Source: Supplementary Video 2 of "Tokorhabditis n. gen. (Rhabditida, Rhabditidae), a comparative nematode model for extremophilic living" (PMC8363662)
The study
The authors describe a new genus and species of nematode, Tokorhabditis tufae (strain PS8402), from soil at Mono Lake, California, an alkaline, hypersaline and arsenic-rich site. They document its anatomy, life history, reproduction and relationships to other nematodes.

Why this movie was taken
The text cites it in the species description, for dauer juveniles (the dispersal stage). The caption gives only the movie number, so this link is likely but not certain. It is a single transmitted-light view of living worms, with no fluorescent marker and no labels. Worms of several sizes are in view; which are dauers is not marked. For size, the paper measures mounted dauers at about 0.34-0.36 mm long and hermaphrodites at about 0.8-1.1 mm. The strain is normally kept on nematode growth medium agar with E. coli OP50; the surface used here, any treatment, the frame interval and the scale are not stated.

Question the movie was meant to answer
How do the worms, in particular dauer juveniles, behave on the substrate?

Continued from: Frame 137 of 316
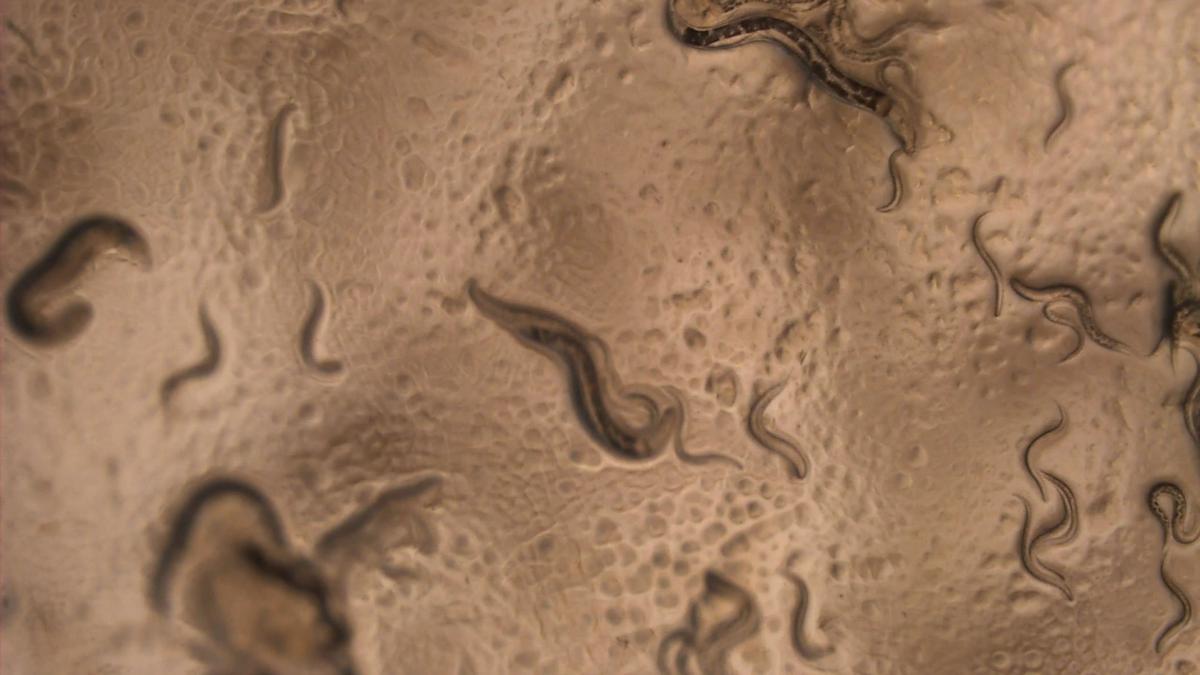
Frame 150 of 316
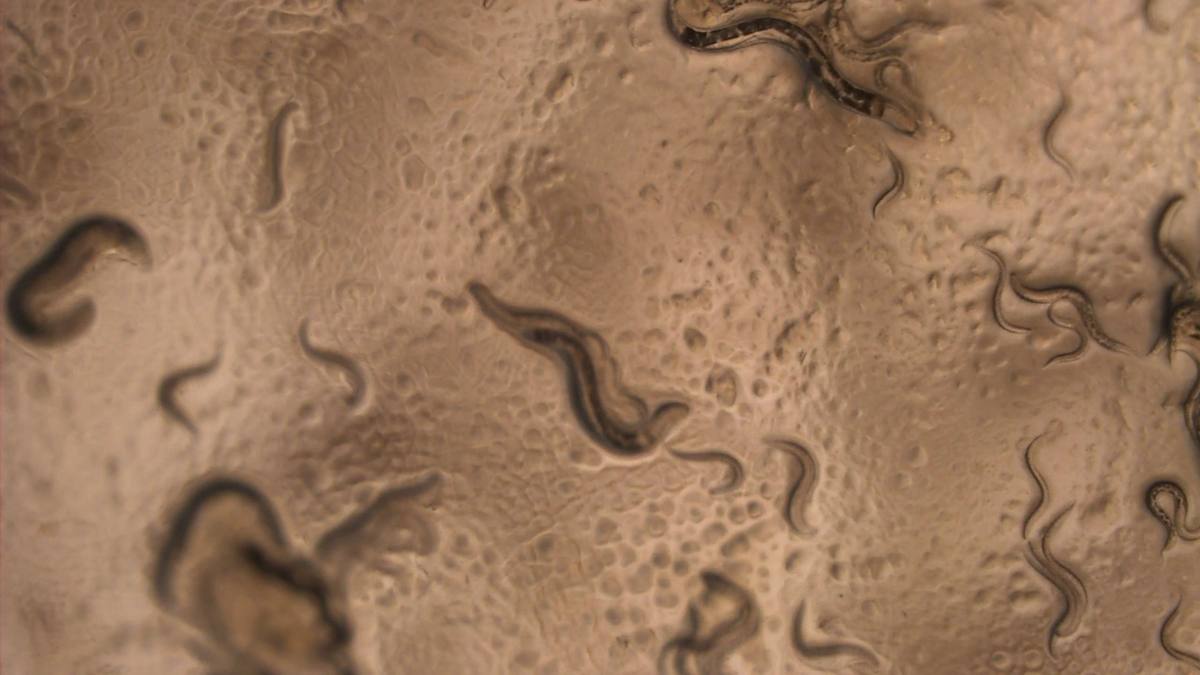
The juveniles turn a brief contact into side-by-side travel. Below the hooked worm, the front pair first curls into the flank of the worm that earlier reversed course, then swings round and slides in beside it until three bodies nest their bends and head the same way. A fourth worm keeps following, its leading tip reaching the bundle's trailing end. Shared film probably zips the bodies together and mechanical contact keeps their waves in phase, though touch-guided steering is possible. Contact did not make any of them reverse; it led to alignment.

Other contacts end. The juvenile at the central worm's lower end slips almost free and hooks its leading end as it leaves, while the stout worm's end uncurls; the small worm below the upper stout worm is now clear too. The slender worm near the hooked worm does not simply pass on but curves beneath it. The nearly straight worm remains quiescent apart from a small bend at one end, and no raised waving is evident.

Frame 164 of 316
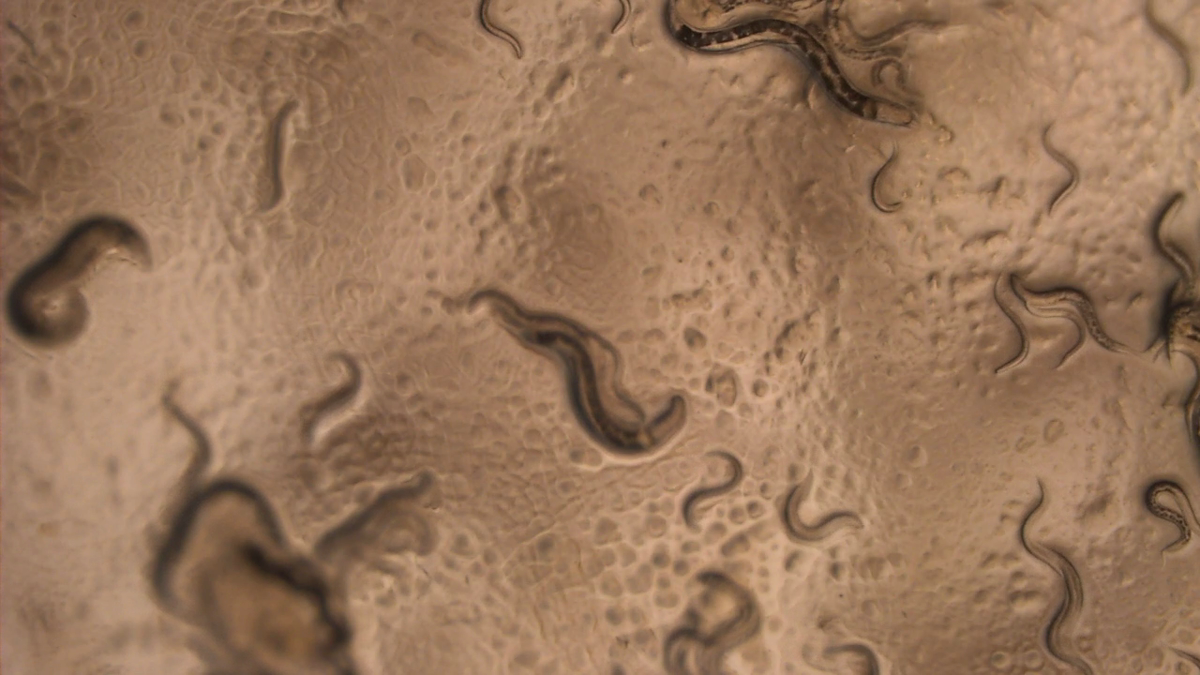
The juveniles are leaving one set of contacts and making others, which fits continued exploration better than settled clustering. The juvenile released by the central stout worm carries its hook backward along its body as it crawls, turning its path away from that worm. Next to it, the probable pair bends together in the other direction, so nearness alone does not make neighbours align. Below the hooked worm, by contrast, the trailing worm slides up against the aligned bundle and they advance as one nearly continuous S, as expected if the film holds touching bodies together.

At the hooked worm, the worm that had curved beneath it swings its leading end outward as it crawls past the tip, so that curve was probably just one half-wave. A second slender worm, looped beneath the hooked worm until now, uncoils and slides along its flank until the two lie nested. Farther left, a juvenile straightens and runs its leading end into the blurred stout body. The slender end that has been projecting beside the central worm's tapered tip bends over, and it probably belongs to a juvenile lying along that worm. The stout worms only curl their ends, the nearly straight worm stays quiescent, and no nictation is evident.

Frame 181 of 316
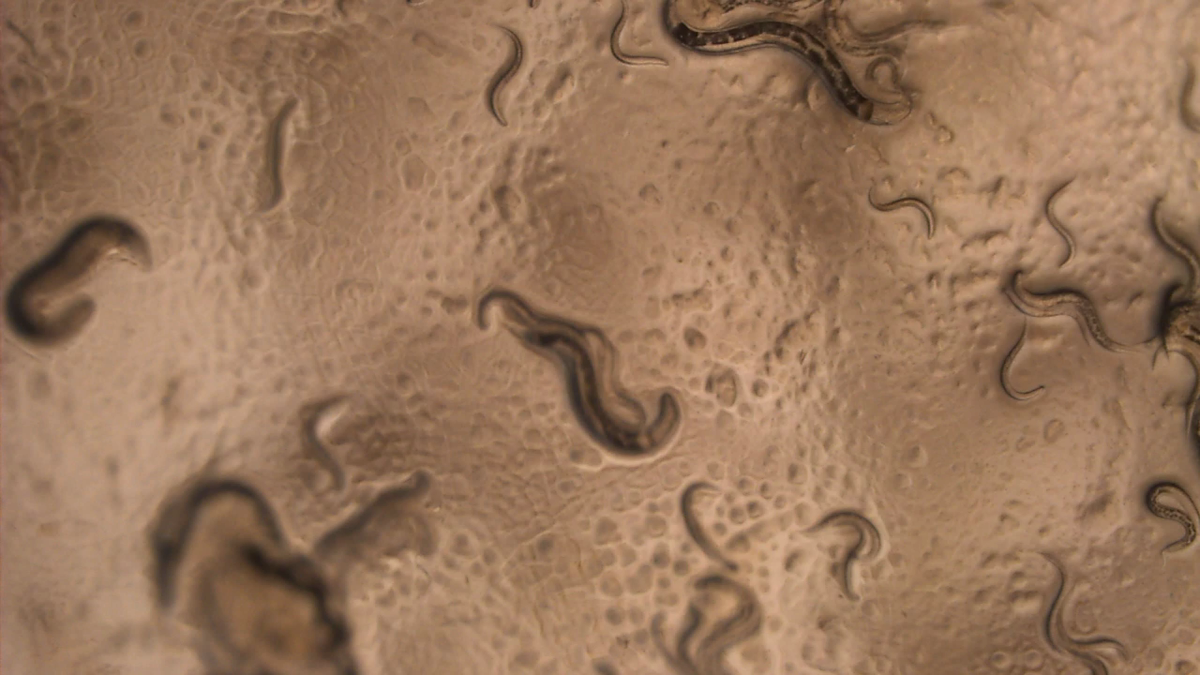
The juveniles keep changing partners and now move off stout bodies and onto them in the same interval. Near the blurred stout body at lower left, the juvenile that had pushed its leading end in slides completely out of sight along or beneath it, and a smaller neighbour crawls toward the same body. Film adhesion, shelter or chance could explain this.

The slender worm beneath the hooked worm does the opposite: it draws its tail almost free and then curls its leading end into a new bend. The juvenile released by the central worm crawls on until it reaches the coiled bodies below, while the probable pair passes through a shared bend and turns by roughly a right angle, staying together. As the aligned bundle leaves view, one member bends its leading end away from the rest and peels off, so film attraction and shared waves hold these worms together only loosely.

The slender end beside the central worm's upper tip hooks over more tightly. A gap shows between it and the stout worm's own tapered tip, so a separate juvenile is probably lying there. The nearly straight worm remains quiescent, and no nictation is evident.

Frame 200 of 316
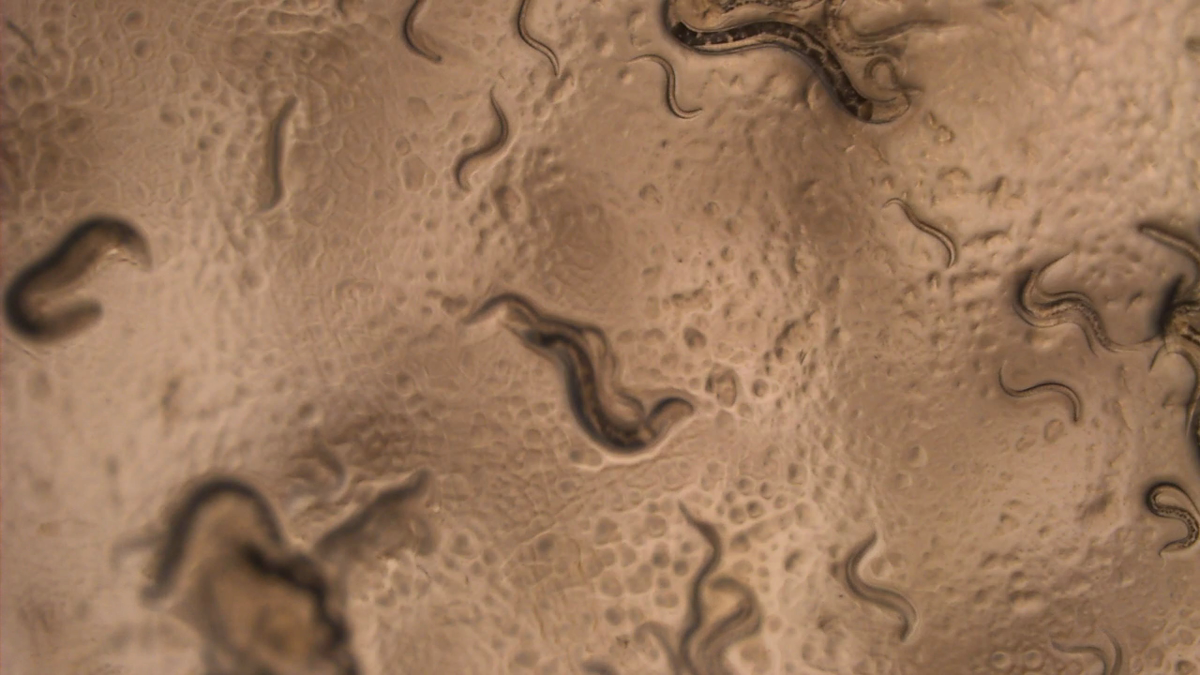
The juveniles keep exchanging contacts, with one worm joining the hooked worm near the right cluster as another leaves. The newcomer crawls down from above and slides along that worm's curled end, while the slender worm below draws its tail free and crawls toward the right cluster. Such turnover argues against lasting attachment, but attraction over short periods remains possible.

The juvenile released by the central stout worm threads down beside the coiled bodies, its path bending along theirs, probably guided by the shared film as well as its own muscle waves. The probable pair completes its turn and crawls on as a compact S, still without visibly separating. Two slender worms enter along the upper edge, while another crawls down beneath them.

At lower left, the smaller juvenile slips almost out of sight against the blurred stout body, and a faint tip appears on that body's far side, possibly an earlier visitor emerging. The central worm's lower end uncurls and the slender end beside its upper tip straightens outward, while the stout trunk does not move. The nearly straight worm stays quiescent, and no nictation is evident.

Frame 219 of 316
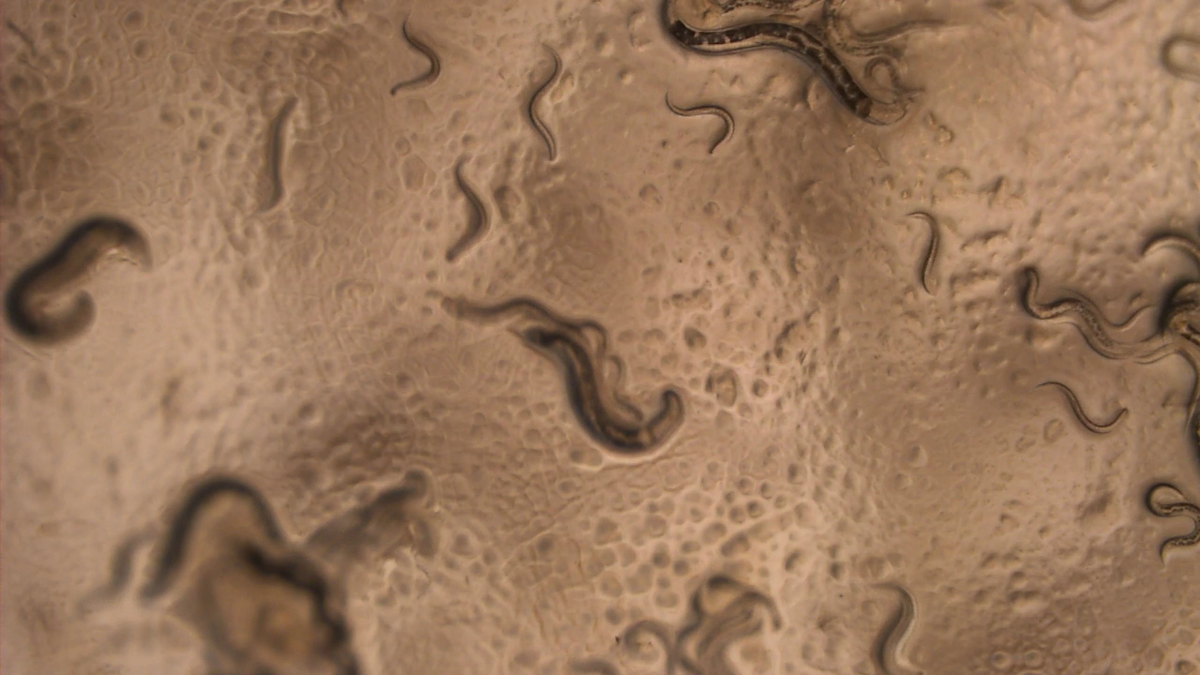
The juveniles are still streaming across the surface, and two now extend out from stout worms. At the central worm's upper end, the slender body lying along the flank extends steadily past the stout worm's own tapered tip, while small loops of slender body stand out from the flank behind it. At lower left, the faint tip beyond the blurred stout body lengthens into a bent slender shape, supporting passage along or beneath it. Shared film probably guides such routes along larger bodies; neither case shows a birth.

Three worms near the upper edge all crawl downward, each passing its bends backward, and one nears the extending juvenile without visible contact. Their similar headings could reflect a common cue or chance. The threading juvenile is drawn into the coiled bodies below, while the compact pair keeps crawling out of view. The stout worms only curl their ends, the nearly straight worm stays quiescent, and no nictation is evident.

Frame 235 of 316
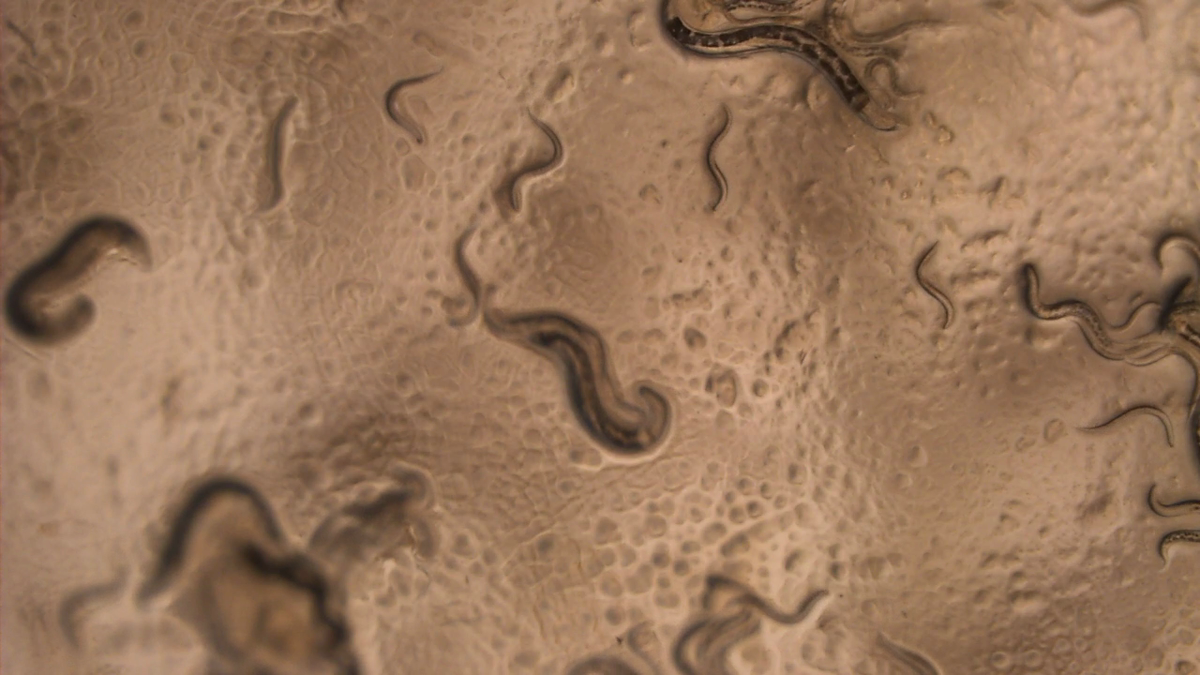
The juvenile extended beyond the central stout worm slides back along it, while another arrives at the same end. The projecting body shortens toward the stout worm's flank and the loops along the flank straighten out. In *C. elegans*, reversing the direction of the muscle wave backs a worm up like this, here probably along the shared film. The retreat begins a few frames before the newcomer touches, so touch cannot have started it; a chemical or mechanical cue through the film, or coincidence, could have. The stout worm's lower end meanwhile tightens its curl.

The arriving juvenile touches the withdrawing worm's end near the stout tip, then swings its leading end out past it to the other side, suggesting it is crossing rather than settling. A second juvenile follows behind it, and the others nearby also keep heading downward, consistent with a shared cue or chance.

At lower left, the worm beyond the blurred body crawls farther out, and a slender end extends from the coiled bodies below. The nearly straight worm stays quiescent, with no clear nictation.

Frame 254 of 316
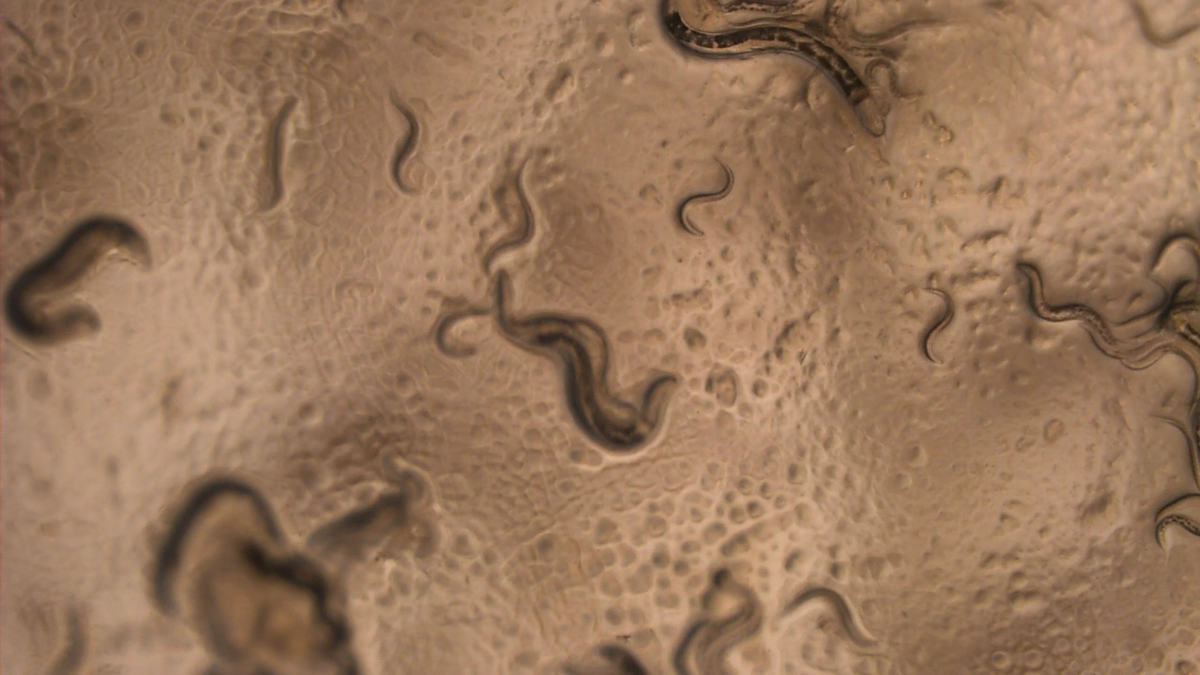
The juvenile that arrived at the central stout worm is crossing its upper end, as suspected, while the follower takes the same route down to it. The first juvenile's trailing end shortens toward the crossing point as its leading end lengthens and hooks beyond, so forward undulation carries most of the body across. The juvenile that had backed in does not leave: its blunt end, probably the head, bends upward beside the crossing worm and meets the follower. It was touched without drawing back further, so contact here provokes no visible escape. The stout worm's own lower end, probably its head because the dark gut stops short of it, opens outward while the trunk stays anchored.

Elsewhere, contacts end: the slender worm frees itself from the coiled bodies, and the one beyond the blurred body crawls away. Near the right edge, another slides in against the cluster. The other downward-moving juveniles make successive opposite bends, showing ordinary crawling rather than a coordinated turn. The nearly straight worm remains quiescent, and no nictation is evident.

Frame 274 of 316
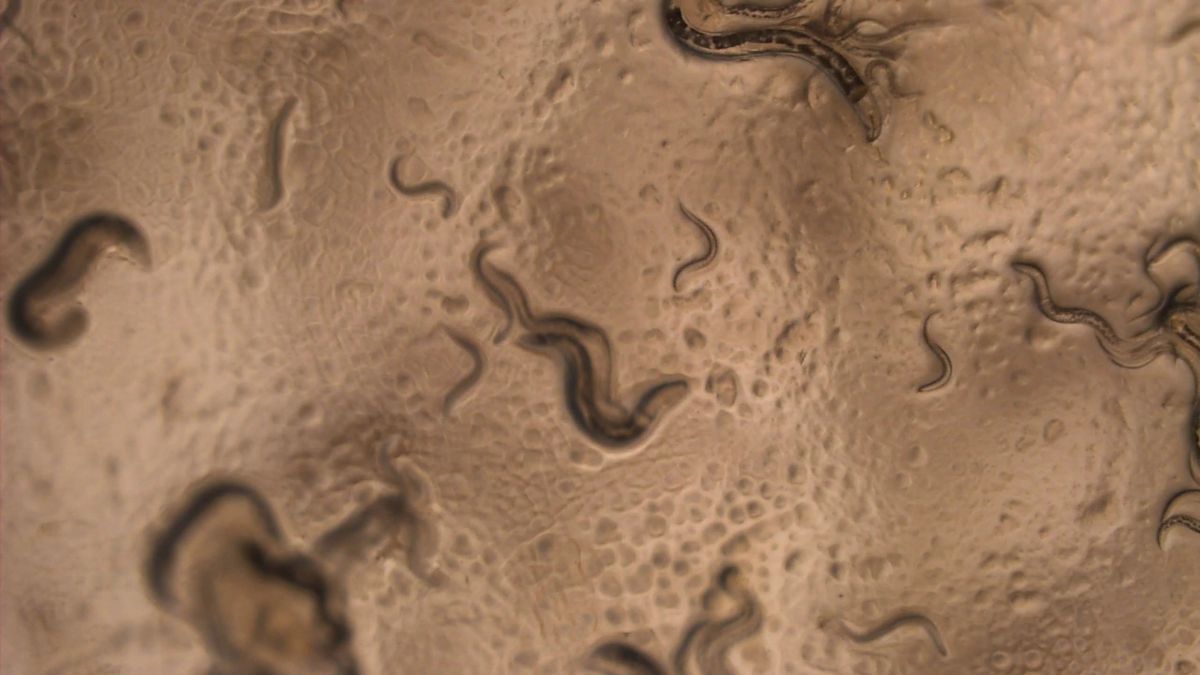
The juveniles are trading places at the central stout worm: the one crossing its upper end slips its tail free and crawls off downward, while the follower arrives and is drawn in. The lingering juvenile's blunt end does not withdraw. It and the follower slide past each other and lie flank to flank, then the follower's leading tip emerges beside the stout worm's own tapered tip. This looks like passing in a shared film, with touch causing no visible reversal.

The downward-moving juveniles no longer share a heading. One turns roughly a right angle, its leading end curving toward the central group as its body follows, while the others alternate bends and continue down. That weakens the idea of a common cue.

The slender worm freed from the coiled bodies crawls farther away. The central worm's lower curl opens wider around an anchored trunk, and the nearly straight worm stays quiescent. No nictation is evident.

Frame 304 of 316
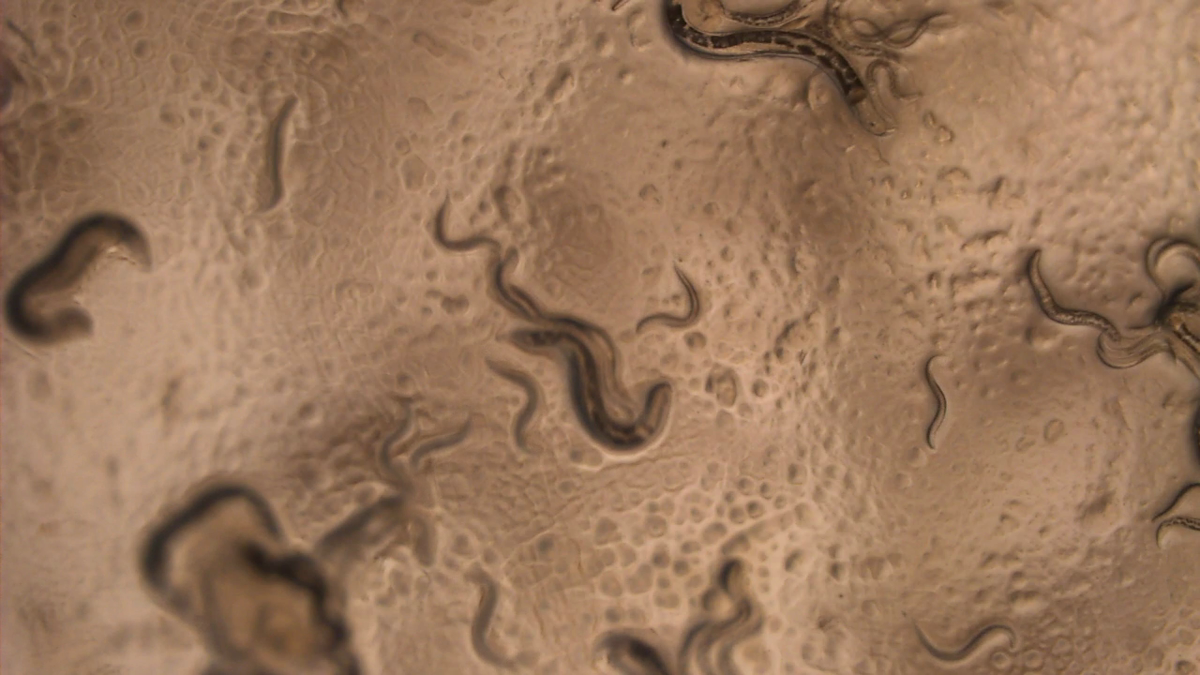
Juveniles keep passing through the central stout worm's contacts, with one leaving as another arrives. The follower draws its tail clear and crawls off beside the stout worm, so it too was crossing rather than settling. The worm it passed, probably the backed-in juvenile, stays against the stout flank, suggesting that travellers and lingerers coexist. The juvenile that had turned toward this group now runs its leading end into the lingerer's projecting tip. A chemical cue, a film track left by earlier worms, or chance could bring successive juveniles to this same end.

The first crosser steers its leading end into the blurred group at lower left while another juvenile slides free and crawls away, the same turnover at a second site. To the central worm's right, a juvenile bends one way then the other as it advances, so its latest curve toward the stout worm may be just a half-wave.

The stout worm's lower curl tightens again, making its earlier opening a passing flex. The nearly straight worm remains quiescent, and no nictation is evident.

